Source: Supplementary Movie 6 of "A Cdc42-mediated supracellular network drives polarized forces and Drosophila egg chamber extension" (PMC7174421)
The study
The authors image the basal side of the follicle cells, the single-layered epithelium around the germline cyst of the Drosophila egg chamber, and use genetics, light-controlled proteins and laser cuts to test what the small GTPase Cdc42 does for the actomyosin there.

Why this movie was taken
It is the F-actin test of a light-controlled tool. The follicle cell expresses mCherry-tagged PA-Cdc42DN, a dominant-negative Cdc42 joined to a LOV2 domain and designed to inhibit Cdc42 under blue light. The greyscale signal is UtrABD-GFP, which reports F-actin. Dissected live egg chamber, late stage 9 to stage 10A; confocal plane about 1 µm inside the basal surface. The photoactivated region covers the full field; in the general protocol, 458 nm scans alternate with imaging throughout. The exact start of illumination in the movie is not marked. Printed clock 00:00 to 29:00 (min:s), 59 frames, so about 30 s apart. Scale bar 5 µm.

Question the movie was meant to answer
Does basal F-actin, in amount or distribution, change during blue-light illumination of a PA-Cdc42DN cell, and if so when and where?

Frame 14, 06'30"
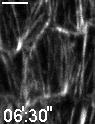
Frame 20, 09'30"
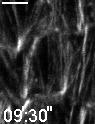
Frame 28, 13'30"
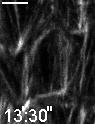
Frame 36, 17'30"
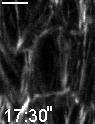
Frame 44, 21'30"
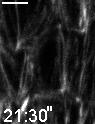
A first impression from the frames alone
A neighbour-side actin plaque forms at the foot of the weakening lateral bundle and outlasts almost everything else. Frames: a small focus appears at this border at 5.5 min, becomes a bright node by 9 min, then a compact oblique rod. The rod stays the brightest F-actin in the field to 29 min, while the central cell empties and its adjoining lateral bundle splits, thins and splays. The rod's tip abuts the bundle's foot across a narrow gap throughout. Knowledge: basal bundles end at integrin adhesions, and adhesion-linked actin can grow under load. Inference: the neighbour may reinforce its anchorage where the central cell's pull changes, so tension may be handed across the border. Alternatively, this neighbour may simply express less of the tool. Late gain in a dimming field argues against bleaching alone.

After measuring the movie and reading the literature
A lasting actin rod at a cell corner
In one movie, one very bright actin rod does build up beside the light-treated cell and outlasts nearly everything else, but part of its appearance coincides with a jump in the whole image and nothing shows that tension is passed to it.

When Cdc42 is inhibited in one follicle cell, its basal stress fibres fade from the middle. The first reader saw the opposite next door: an actin plaque growing in the neighbour at the foot of a weakening bundle, as if it were reinforcing its anchor.

What cannot be tested comes first. This is one rod in one movie. There is no baseline before light, no z-stack, no adhesion or myosin marker and no cut. Cause and mechanism are open.

The rod is real. In the part clear of the clock it rises from 129 to 238 (x1.84) between frames 6-11 and 46-59, against 4 of 4 reference regions, and is the largest local gain in the field. Bleaching cannot make it. Its pixels clip, so late growth is unmeasurable.

Its birth is less clean. Two bundle ends already lie there in the first frames, and over that start the gain is only x1.47. One large step, frame 13 to 14, coincides with the strongest whole-field discontinuity, and the change from blob to rod with the second strongest, probably small shifts of imaging plane. Yet an equal step at 15 to 16 coincides with no jump, and brightness holds through the jumps at 19 to 20 and 39 to 40. Focus helps but is unlikely to be everything.

The tension story lacks support. The bundle foot dims to x0.63, but relative to other tissue it falls against two references (x0.54, x0.92) and rises against two (x1.17, x1.47), so special weakening is undecided. I first wrote that it did not weaken; that was too strong. In the published colour version of this cell, the tool's mCherry lies inside the arch and at the right, with little visible over the left bundle or lower neighbour: both structures may sit in tool-poor cells. Nor is gain confined to this border: 2 of 5 foci followed gain, the other at lower right.

The one comparable control, light-insensitive tool with the same reporter, has a transient bright bundle end but no lasting rod. One against one settles nothing.

The paper shows the rod in Fig. 4e without comment. It reports that wild-type cells beside illuminated tool cells lose medial F-actin, and Fig. 5h shows an edge patch in one. Supplementary Figs 6, 7 and 9 do not measure such corners. Integrin-mutant clones also make neighbours reorganise fibres.

Most likely (inference) a neighbour's bundle end condensed at a corner and came into plane: a single case of known lateral or corner actin enrichment.

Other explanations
1. Neighbour consolidation caused by loss of Cdc42 activity next door, as a form of the paper's non-cell-autonomous effect (about 20%). For: the tool-negative cell in Fig. 5h has a bright edge patch at 24 min; 0 of 1 control shows a lasting equal. Against: 1 event, no baseline; a second absolute gain at lower right shows the site is not special.
2. Load-driven reinforcement with tension handed across the border, the reader's idea (about 8%). For: tip and foot abut; the foot does fall in absolute terms and against 2 of 4 references. Against: it rises against the other 2; the bundle may not be the central cell's; no force, myosin or adhesion data.
3. Pure focus or z-shift artefact (about 10%). For: jumps at 13->14 and 19->20; lower-right corner brightens at the same step, 145 -> 234. Against: +52 step at 15->16 off any jump, no brightness change at 19->20 or 39->40, 20-min persistence.
4. Spontaneous contraction cycle (about 7%). Basal actomyosin oscillates here, but 20 min without falling is long for one pulse.
5. Bleaching or display scaling alone: rejected, absolute gain x1.84.

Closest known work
Nearest: PMC7174421 (source, opened). Same: this cell and rod in Fig. 4e; neighbours shift F-actin from medial to lateral after light (Fig. 5). Left as new: only the description and time course of one discrete corner rod.
PMC7263567 (passages opened): integrin-mutant follicle cells redistribute actin to cortical protrusions and whip-like structures at tricellular junctions; wild-type neighbours reorient stress fibres towards mutant cells at S10B. Same: corner actin, neighbour response. Differs: integrin loss, whips described in rotating stages, no live plaque.
PMC5399299 (passages opened): beta-integrin and Talin at both ends of basal myosin fibres; E-cadherin loss shifts F-actin from medial to junctional. Differs: no neighbour plaque.
PMC8610420 and PMC11888364 (abstract openings only): stress fibres growing at adhesions in migrating follicle cells; crosslinker at tricellular junctions under tension.

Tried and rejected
My own first claim that the bundle foot does not fade more than its neighbours: withdrawn, it depends on the reference. My first weight on focus: lowered a little, since rod brightness is unmoved at two of three jumps and rises off a jump. Clock text as cause: rejected for the upper rod, rows 98-105 hold no digits. Lateral drift: about 2 px over the movie. Bleaching alone: rejected. Movie 7 bundle end as a repeat: rejected, it does not persist. Jump measure validated: it finds the obvious jumps in Movie 7 at 20->21 and 40->41 (0.22, 0.12). Searches for tension transfer in this tissue: no match found.

